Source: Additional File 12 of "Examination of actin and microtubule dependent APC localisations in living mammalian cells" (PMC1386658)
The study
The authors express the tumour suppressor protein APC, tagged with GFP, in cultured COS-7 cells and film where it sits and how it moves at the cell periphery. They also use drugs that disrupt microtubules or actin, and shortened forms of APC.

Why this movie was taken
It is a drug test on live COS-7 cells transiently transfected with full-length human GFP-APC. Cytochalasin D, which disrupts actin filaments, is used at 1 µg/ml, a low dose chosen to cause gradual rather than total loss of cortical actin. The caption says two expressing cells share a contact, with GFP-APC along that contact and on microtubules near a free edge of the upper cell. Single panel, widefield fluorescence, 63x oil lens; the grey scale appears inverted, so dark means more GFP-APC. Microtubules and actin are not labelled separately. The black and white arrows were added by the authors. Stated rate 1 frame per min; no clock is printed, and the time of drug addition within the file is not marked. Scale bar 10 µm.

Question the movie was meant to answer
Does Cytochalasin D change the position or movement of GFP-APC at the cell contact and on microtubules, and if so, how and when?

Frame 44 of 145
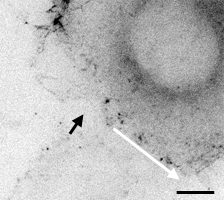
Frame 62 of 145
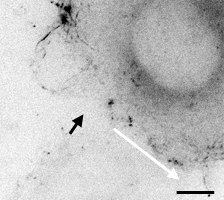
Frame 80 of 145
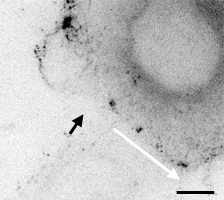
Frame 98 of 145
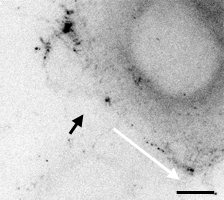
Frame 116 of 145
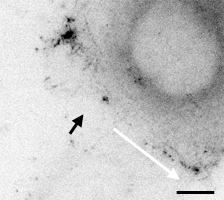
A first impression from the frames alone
A line of APC clusters that had been creeping one way splits abruptly and moves in opposite directions. Frames: clusters slide slowly along the border away from the free edge. At about frames 77-80 the row next to the end cluster jumps and keeps running the same way, while the end cluster turns back toward the free edge. The gap between them grows from about 10 to 18 µm by frame 98, then movement slows. The nucleus does not follow the end cluster. Knowledge: a contractile cortex under tension recoils both ways when cut, quickly at first and then more slowly. Inference: low-dose Cytochalasin D may let a tensed cortical belt tear or an adhesion fail, with the APC clusters acting as natural markers of that recoil. The background predicts gradual loss, so a sudden failure is unexpected.

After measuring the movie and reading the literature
Drugged cell border snaps and recoils both ways
In one cell treated with an actin-weakening drug, a row of APC protein clusters along its border moved slowly, then at one moment the two sides of one gap sprang apart in opposite directions, as a tight band would if it gave way.

What is untested comes first. Actin, adhesion and myosin are not labelled or blocked in this cell, and there is no pre-drug or long untreated film, so the cause is inferred from motion and from one companion movie.

What is seen is one event in one cell. APC clusters on the upper cell's border ride slowly toward the lower-right vertex. Between frames 50 and 78 the gap between the end cluster (A) and the next row (B) widens from 5.6 to 8.4 µm. At frame 78 all three followed groups change speed together: B and the farthest group (C) accelerate in their old direction, while A reverses. The A-B gap is 19.7 µm by frame 98 and the B-C gap shrinks. A's reversal survives subtraction of nuclear movement, and a fixed dot and the focus are steady.

Figure 8's printed times match about 10 s per frame, not the captioned 1 frame per min, and Methods give 3-10 s. The split therefore starts within about one 10-s interval, with B leaving at about 4 µm/min.

Opening of one gap while the next closes is what local failure under tension predicts. In the one other Cytochalasin D movie, GFP-actin at one edge parts and both ends retreat. In three movies without this drug, no comparable opposed event appears: the strongest opposed score is 0.93 here against 0.54-0.69. This margin is modest; single-track kinks in controls are not far below (up to 2.91 against 3.87 µm/min), an earlier version of the detector lost B and failed to discriminate, and control films are few, two of them short.

Other evidence limits the claim. Dots remain in the gap, so the break may be partial. Only A fits one exponential; B and C keep moving, which suggests active contraction toward the vertex besides elastic recoil. Adhesion release is a live rival. The reader's 'cortex tears or adhesion fails' stands in outline; simple passive recoil does not.

It is not unexpected. The authors state that the actin belt 'thins, snaps and contracts' at this dose and that APC resembles actin. They describe one direction only, and I found no mention of the abrupt split, the reversal or the kinetics in the text or Figures 6-8. Recoil after laser cutting of stress fibres is known. The result is a well-resolved single case of a known behaviour. APC plus actin imaging with myosin inhibition would decide between tear and release, and between recoil and contraction.

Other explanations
1. Adhesion (cell-cell or cell-matrix) lets go and redistributes load, cortex intact. For: the authors describe contact breakage; B turns from a row across the border to one along it. Against: an intact band should hold A and B together, yet they part by 11 µm. Joint failure is possible. About 0.18.
2. Ordinary active contraction toward the vertex with no break. For: explains direction of B and C and their continued motion. Against: does not explain A's reversal or the single-frame onset. About 0.04.
3. Microtubule transport of clusters. Against: 3 of 3 groups change together; about 4 µm/min is well below the paper's 20 µm/min comets; junctional APC is stable in nocodazole. About 0.02.
4. Stage, focus or splice artefact. Against: static dot, nucleus-corrected reversal, smooth focus. About 0.01.

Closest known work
Nearest: PMC1386658 (opened), same drug, dose and cells; belt snaps and contracts and APC behaves like actin. Left as new: the timed two-sided APC split, the reversal, the prior widening, and the corrected clock.
PMC4559901 (opened at passages): laser-severed stress fibres retract and are fitted with a Kelvin-Voigt time constant over 80 s. Same kind of recoil; differs in a laser cut of stress fibres, not failure at a drugged border.
PMC10148130 (opened by keyword): APC-driven actin at junctions; keyword hits were only in the reference list.
PMC6424563 (abstract only): junction laser ablation in Xenopus; different system and trigger.
Nine searches of open titles and abstracts found no APC clusters used as markers of a drug-induced cortical break.

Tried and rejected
First automated detector: its step limit lost B, and it did not separate this movie from nocodazole (opposed spread 1.24 against 1.16); no conclusion drawn. A check raised the limit, the same for all movies, and recovered the known event; its margin over controls is modest, and S9's peaks come partly from dot hopping. S8 pixel size was read from the Fig. 6A bar by eye.
Hand-seeded tracks gave separation-rate changes of at most 0.55 (S9) and 1.83 (S10) against 4.69 µm/min (A-B); S8 tracks hopped.
A single exponential for all groups: rejected for B and C.
Centroid tracks before about frame 38 hopped and are not used.
Free-edge microtubules and lower-cell dots lost lock, so whether the neighbour cell moved is unknown.
'Edge cable thins' in S11, stated in my first version, is withdrawn: the profile does not establish it.

